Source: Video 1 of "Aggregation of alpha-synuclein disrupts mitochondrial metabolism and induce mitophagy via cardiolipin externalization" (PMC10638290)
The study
The authors use a light-induced protein aggregation (LIPA) system, in which a plant photoreceptor (CRYolig2) that clusters under blue light is fused to mCherry, with or without alpha-synuclein, a protein linked to Parkinson's disease. They ask how alpha-synuclein overexpression and aggregation each affect mitochondria.

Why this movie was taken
It is the unstimulated condition of the control construct, LIPA-Empty (CRYolig2-mCherry without alpha-synuclein), in a series covering 0 to 24 h of blue light stimulation. Live HEK cells stably expressing LIPA-Empty (mCherry, red) also express mitochondria-targeted GFP (mitoGFP, green). One cell is shown in a single two-colour panel. Confocal imaging of a 2 µm stack; the printed clock runs from 0.0 to 237.5 s, about 2.5 s per frame (the legend says cells were imaged for 5 min). Scale bar 10 µm.

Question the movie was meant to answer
Without prior light stimulation, how is the red control protein distributed in the cell, how do the mitochondria look and move, and is there any contact between red clusters, if present, and mitochondria?

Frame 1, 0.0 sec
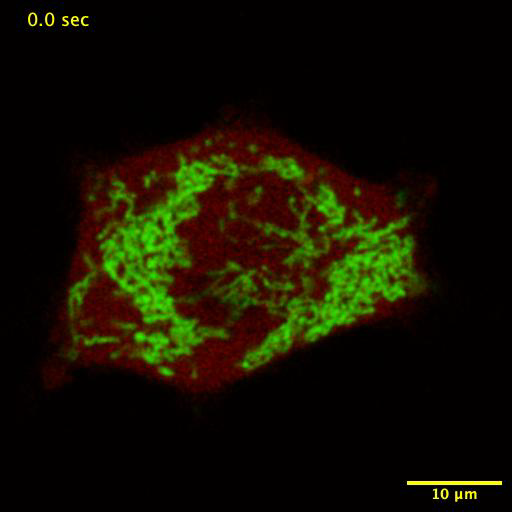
This HEK cell carries a light-responsive clustering protein that should currently be idle. CRYolig2 is a plant cryptochrome variant that oligomerises when its flavin absorbs blue light and dissociates again in the dark; here it is fused to mCherry without alpha-synuclein, so the cell shows what the scaffold alone does to mitochondria. MitoGFP marks those mitochondria, which in healthy cells constantly fuse, divide and travel along microtubules, balancing a connected network against separate units. The movie sets the baseline: is the fusion protein dispersed before stimulation, and how do mitochondria behave beside it?

At the start, LIPA-Empty looks soluble. Its mCherry signal fills the cytoplasm out to the cell's corners and continues, slightly weaker, through the central region that is probably the nucleus, with no distinct clusters, so there is no aggregate for mitochondria to contact. The mitochondria form mostly tubular, looped and branched networks, packed into two masses flanking that region. Finer, fainter tubules cross it, probably running above or below the nucleus, and a few short rods and dots lie near the cell edge. That argues against widespread fragmentation, though dense packing hides true connectivity. Exciting GFP normally uses blue light, so imaging itself could start clustering, which makes later frames worth checking.

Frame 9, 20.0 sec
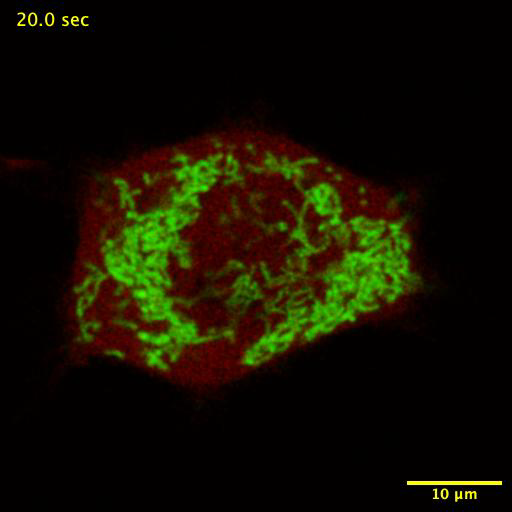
The cell is pulling in one of its corners while its mitochondria remodel within seconds. The lower-left corner retreats by about 3.5 µm in 20 s, leaving thin fibres behind, as when adhesions release and cortical tension (probably actomyosin) draws the edge in. LIPA-Empty brightness inside the cell does not fall, so a focus change is unlikely. Mitochondria in that corner change with it: a continuous tubule constricts into about three beads by 10 s and is in separate pieces by 15 s. That is the best fission candidate here, but pearling without division (described elsewhere, PMC13627768) or links outside the slab could look alike.

Away from the corner, thin tubules change most. The long one crossing the nuclear region from the right-hand mass dims and shortens, leaving a branched stalk with a bulbous tip nearby; retraction, a break or a tilt out of the 2 µm slab could each explain this. A group beside that stalk gathers into a ring-like knot. The dense masses largely hold position, probably through crowding and tethering.

LIPA-Empty remains diffuse. In HEK cells blue light can cluster LIPA-α-syn within seconds, but LIPA-Empty clusters less readily (PMC8936469), so 20 s is too early to exclude imaging-induced clustering. A faint process also appears beyond the upper-left corner by about 10 s.

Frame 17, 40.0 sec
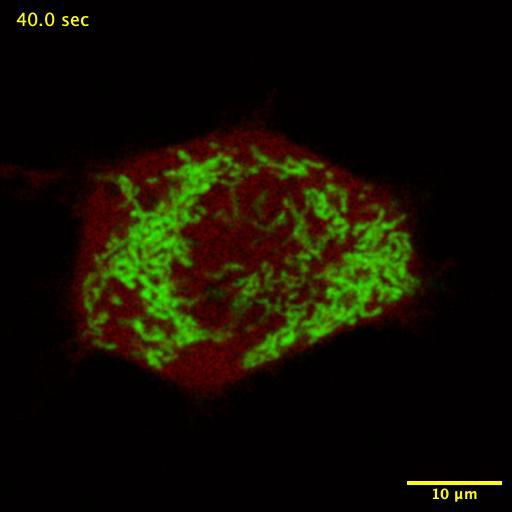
The network keeps reshaping mainly at its loose parts, as expected when motors pull on thin tubules while packed perinuclear mitochondria stay anchored by crowding. Around 30 s a faint, thread-like mitochondrion spans the upper nuclear region between the left mass and the bulbous tip; by 40 s that span is mostly lost and a short strand hangs from the upper network instead. A motor-drawn tubule could extend and withdraw this fast, but so could a thread sliding through the 2 µm slab. The compact knot loosens into open loops, so it was temporary rather than the start of lasting clumping or swelling. Tubules at the right mass's upper edge splay apart.

The lower-left corner keeps retracting, though more slowly, by nearly 1 µm more, and the outlying tubules there move inward with the edge. At the upper-left corner the surface is active: the process beyond it brightens into a streaked, ruffle-like fold approaching the cell. Just inside that corner a patch a little under 1 µm across, from which LIPA-Empty is partly excluded, appears at about 30 s and is still there at 40 s; a small fluid-filled compartment or an infolding of the membrane would look like this. Elsewhere LIPA-Empty remains diffuse, with no distinct clusters to contact mitochondria.

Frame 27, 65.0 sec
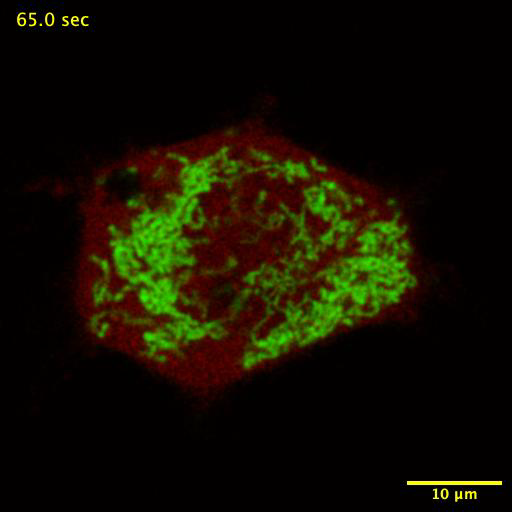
A fluid-filled compartment opens abruptly just inside the upper-left corner, probably by macropinocytosis. The small dim patch there hardly changes until 57.5 s; by 60 s a void about 2 µm across occupies the spot, and by 65 s it is roughly 3.7 µm and excludes both LIPA-Empty and mitoGFP, as a membrane-bound lumen would. Just before, the ruffle-like process beyond the corner folds into small loops (about 45-55 s), then shortens toward the cell. In macrophages, macropinosomes form when such ruffles collide and seal (PMC8355319), so the order fits, but no membrane marker shows a cup closing, and a swelling vacuole or one entering the slab remains possible. The mitochondrial tubule that reached this spot is left as pieces at the void's border, probably pushed aside or out of focus; fission is not shown.

The lower-left corner retracts a further 2 µm, and the mitochondria beside it lie further inward. A tubule on the left mass's inner side curls into a loop by 60 s, while the right mass holds its place. LIPA-Empty stays diffuse just past a minute of imaging, weakening the concern about rapid imaging-induced clustering.

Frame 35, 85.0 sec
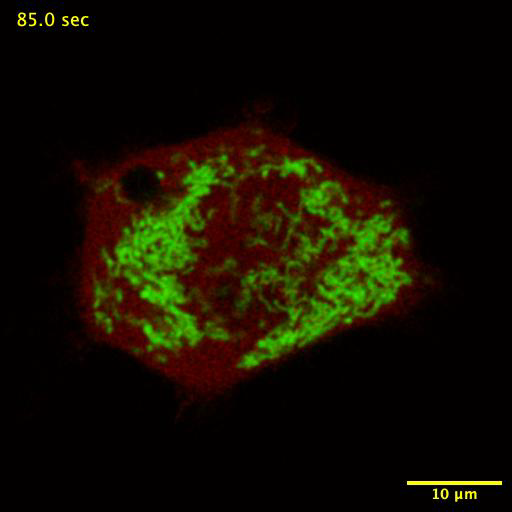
The compartment at the upper-left corner behaves like a real fluid-filled vesicle travelling inward. It darkens, rounds up to about 4 µm and drifts steadily 1-2 µm toward the cell centre, still excluding LIPA-Empty. Macropinosomes in other cells move inward like this after closing at the edge, so this strengthens that reading, though a vacuole settling into the slab could also sharpen. A thin mitochondrion curves along its outer border and a short one sits at its inner side, suggesting that mitochondria are displaced around it. The corner process beyond it keeps shortening.

The network's loose parts keep rearranging. The curl on the left mass's inner side opens or folds back, a thin tubule descends from the upper bridge over the nuclear region by 82.5 s, and the lower meshwork there loosens into longer, curved threads. The left-edge tubules now appear as short pieces, from fission or tilt out of focus. LIPA-Empty still forms no clusters, so these movements continue without aggregate contact.

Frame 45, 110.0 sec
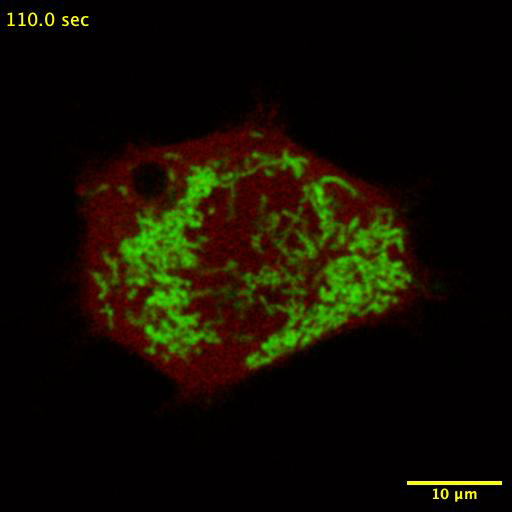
Mitochondrial tubules keep bending and extending, most clearly at the upper edge of the right mass. A tubule there curls into a ring by about 92 s, then opens within the next 5-10 s into a hook whose free arm arches toward the cell edge by 110 s. Such reversibility suggests a flexible tubule bent by motors or its attachments, rather than the stable rounding typical of stressed, swollen mitochondria. Two faint strands now reach from the left mass into the nuclear region, probably over or under the nucleus. They may be growing tubules or threads tilting into the slab. Below the hook, the right mass packs into a rounded whorl without dispersing.

The vesicle moves inward by only about another 1 µm and shrinks slightly, as a macropinosome losing fluid might, though a shift in its section through the slab could look the same. The mitochondrion along its outer border now appears as separate short pieces; fission and tilt remain indistinguishable. LIPA-Empty stays diffuse through nearly two minutes of imaging, so no cluster-mitochondrion contact occurs.

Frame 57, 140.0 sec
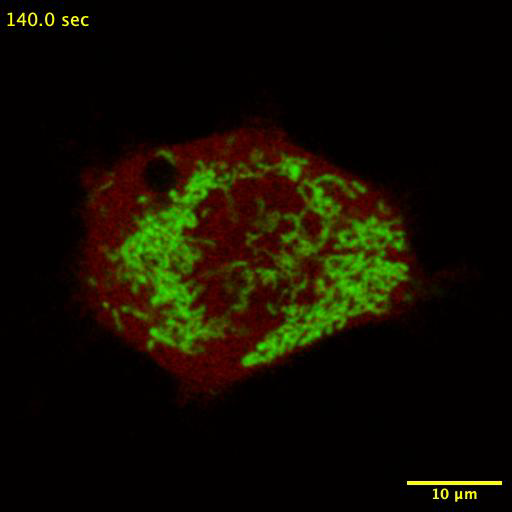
The network keeps exchanging one arrangement for another without a lasting change in form, consistent with flexible tubules being pulled and released. The right mass's whorl loosens within about 10 s into more open, roughly aligned tubules, so it was another transient packing state. Above it, the loose meshwork rounds into a wider loop around a mitochondria-free gap by about 130 s. The hook's free arm stays extended, but its tip thickens and brightens from 125 s, and by 132.5 s a rod about 1.5 µm long lies separate beside it while the arm's own end bends beneath. Fission of the tip could explain this; a second mitochondrion that lay over the tip, which would explain the brightening, could too. A strand from the left mass now arches over the nuclear region to meet the central threads, but overlap alone does not show fusion.

The vesicle drifts about 1 µm further inward and measures roughly 3.5 µm, still compatible with a maturing macropinosome; a mitochondrion now curves along its outer border. The lower-left corner retracts by nearly another 1 µm, while a thin process extends from the right corner from about 120 s and reaches some 6 µm, so the edge withdraws and protrudes at once. LIPA-Empty remains diffuse, so no cluster contact accompanies the remodelling.

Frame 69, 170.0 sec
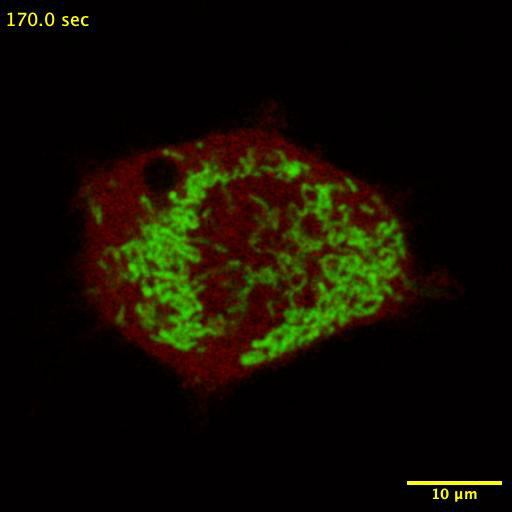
The right mass loosens further as its tubules spread into open loops: by about 160 s a ring opens at its nuclear-facing edge, and it persists to 170 s. Separate, curved tubules remain visible within it, so this looks like unpacking rather than swelling or collapse. The hook above it stays extended until about 162.5 s, then withdraws within 7.5 s to a short remnant. The rod beyond its end does not follow: it stays near the cell edge, so by now it moves as an independent mitochondrion, whether it came from the arm or only lay over it. A faint strand beside the left mass also becomes a short, isolated piece over the nuclear region. The left mass itself opens small gaps but stays in place.

The vesicle nearly stalls and remains about 3.5 µm across, so it neither shrinks nor travels during this half minute; a macropinosome could pause like this, but the stall does not help to identify it. At the right corner the long process shortens and rolls into loops by 170 s, as a retracting ruffle would, while retraction of the lower-left corner has almost stopped. LIPA-Empty remains diffuse at nearly three minutes, with no visible clusters for mitochondria to contact.

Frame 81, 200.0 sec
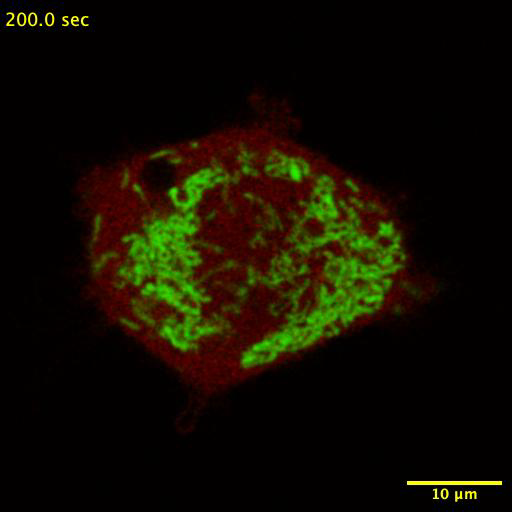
The mitochondria keep trading open and packed arrangements. The hook-shaped end of the tubule bundle beside the vesicle curls more clearly from about 185 s and is nearly a ring by 200 s. On the right, the nuclear-facing ring persists until about 195 s, then narrows, while its larger neighbour is squeezed as tubules repack around it, so the unpacking was temporary too. Threads over the nuclear region become fainter and more broken up, probably from tilting out of the slab as much as from true shortening. Several short rods now lie along the left edge and around the vesicle. Their reappearance suggests that at least some of the earlier losses there were mitochondria leaving the slab.

The cell edge stays active although the lower-left corner has stopped retracting. The looped process at the right corner withdraws to a short fringe by 200 s, the process at the lower corner, faint at 170 s, sharpens and ends in a small loop, and the upper protrusion spreads; actin-driven ruffling probably explains all three. The vesicle barely moves. LIPA-Empty stays diffuse, with no clusters to contact mitochondria.

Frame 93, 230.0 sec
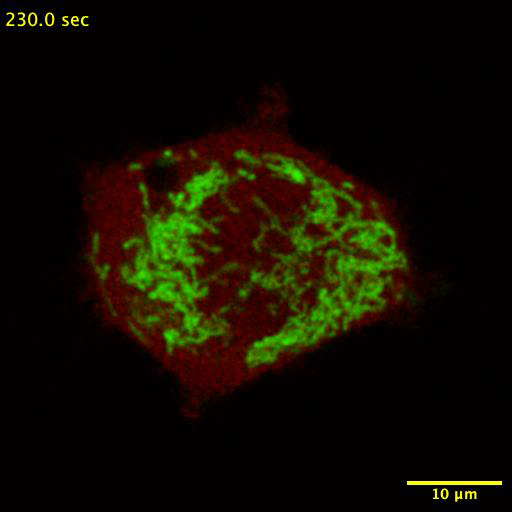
The mitochondria are still swapping packed for extended arrangements, and the thin tubules over the nuclear region, faint and broken at 200 s, return. By 225 s they trace an open, branched loop joined in projection to the right network, which supports the view that much of their earlier loss was tilt out of the slab; new fusion could also contribute but is not resolved. Along the retracted left edge a faint tubule appears from about 220 s and by 230 s runs some 7 µm beside the membrane, joined in projection to a short branch. Its thinness and path suggest pulling along an edge microtubule, though it may partly be entering the slab. The hook beside the vesicle nearly closes into a ring by 205 s, then folds into a compact bundle by 210 s. The right mass spreads again into wide loops near its corner from about 220 s, and longer tubules line its upper edge.

The vesicle stays put and measures about 3.2 µm; mitoGFP overlaps its outer rim by 230 s, probably from a mitochondrion passing over or under it. The looped lower process shortens while the upper protrusion narrows, consistent with actin turnover. LIPA-Empty remains diffuse after nearly four minutes, so in this cell the unstimulated scaffold offers no visible clusters for mitochondria to contact, and they remain tubular and mobile.

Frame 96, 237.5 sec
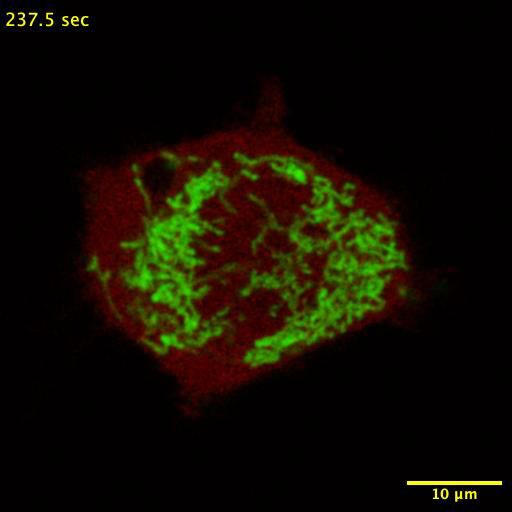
The mitochondria keep remodelling to the end, with some tubules lengthening or meeting as others fold back. At the top of the network, a short rod and the neighbouring bundle become one arched tubule by about 235 s. Fusion could produce this, but end-to-end overlap or a linking segment entering the slab could too. Beside the vesicle, a dot and a thread line up and come closer, but a dim gap still separates them, so they are not shown to have joined. Meanwhile, the long tubule on the right mass's upper edge shortens into a small curl by 235 s, and the wide loops at its corner collapse into tighter, convoluted tubules by 237.5 s, so that spreading was again temporary. The branched thread over the nuclear region and the thin tubule along the left edge persist, and the upper protrusion lengthens by about 1 µm.

LIPA-Empty stays diffuse throughout, with no visible clusters and therefore no cluster-mitochondrion contact. In this one cell, the unstimulated scaffold coexists with a tubular, mobile network showing no progressive fragmentation or swelling; clusters below the resolution limit and longer-term effects remain untested.

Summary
LIPA-Empty is a light-sensitive clustering scaffold that should remain dispersed without blue light, while mitoGFP reports the shape and movement of the mitochondria beside it. LIPA-Empty stays diffuse throughout the cytoplasm, and slightly more weakly over the probable nucleus, from 0 to 237.5 s. The mitochondria form two dense masses flanking the nucleus, with looser tubules between and around them. The masses mostly hold position, probably through crowding and tethering, while loose tubules bend and extend, probably pulled by microtubule motors. Most changes reverse: a knot forms by 20 s and loosens by 40 s, a hook extends by 110 s and has withdrawn by 170 s, and threads over the nucleus fade by 200 s and return by 225 s. Some losses are probably tilt out of the slab. The cell itself changes shape: one corner retracts by about 9 µm, and a vacuole-like compartment opens at about 60 s, reaches 4.1 µm by 70 s, moves about 5 µm inward and stalls by about 140 s. The network shows no progressive fragmentation or swelling.

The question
Without prior light stimulation, the control protein is diffuse in this cell, with no distinct clusters at any time. Puncta are evident in the paper's 3 h and 24 h LIPA-Empty movies, so clusters of that size would have been seen. There is therefore no cluster-mitochondrion contact. The mitochondria are mostly tubular, looped and branched, with a few short rods, and they rearrange within seconds while the dense masses stay in place. The movie answers distribution and contact clearly for this cell, at this resolution. It answers mitochondrial dynamics only partly: two separations, a beading tubule in the retracting corner (7.5-15 s) and a rod at the hook's tip (132.5 s), are fission candidates, but dense packing and movement through the 2 µm slab prevent confident scoring. One cell over about four minutes cannot establish a population baseline or exclude clusters below the resolution limit.

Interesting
First, the compartment follows surface activity: a process beyond the upper-left corner folds into loops at 45-55 s, the void opens between 57.5 and 60 s, and it then shrinks from 4.1 to about 3.2 µm. A macropinosome fits best; in macrophages, macropinosomes form from colliding ruffles (PMC8355319) and shrink over minutes (PMC9203271). I am fairly confident that it is a separate compartment, less so of its identity, since section through the slab could mimic shrinkage. Fluid-phase dextran, a membrane dye and an inhibitor of macropinocytosis would test this.

Second, the lower-left corner retracts by about 3.5 µm in the first 20 s and 6 µm by 65 s, and stops near 170 s. The cell's area in the slab falls by about 10% while LIPA-Empty brightness holds, and thin fibres are left behind, so a focus change is unlikely. Nearby mitochondria move inward with it. I am confident of the retraction but not its cause; an adhesion marker and myosin inhibition would address that.

Third, LIPA-Empty does not visibly cluster although GFP excitation probably delivers blue light throughout. In HEK-293T cells under continuous blue light, LIPA-Empty inclusions accumulate over hours, reaching only about half of the cells by 8 h (PMC8936469), so four minutes of imaging may be too little. I am confident of the absence, not its cause. Graded blue doses in the same cells would find the threshold.

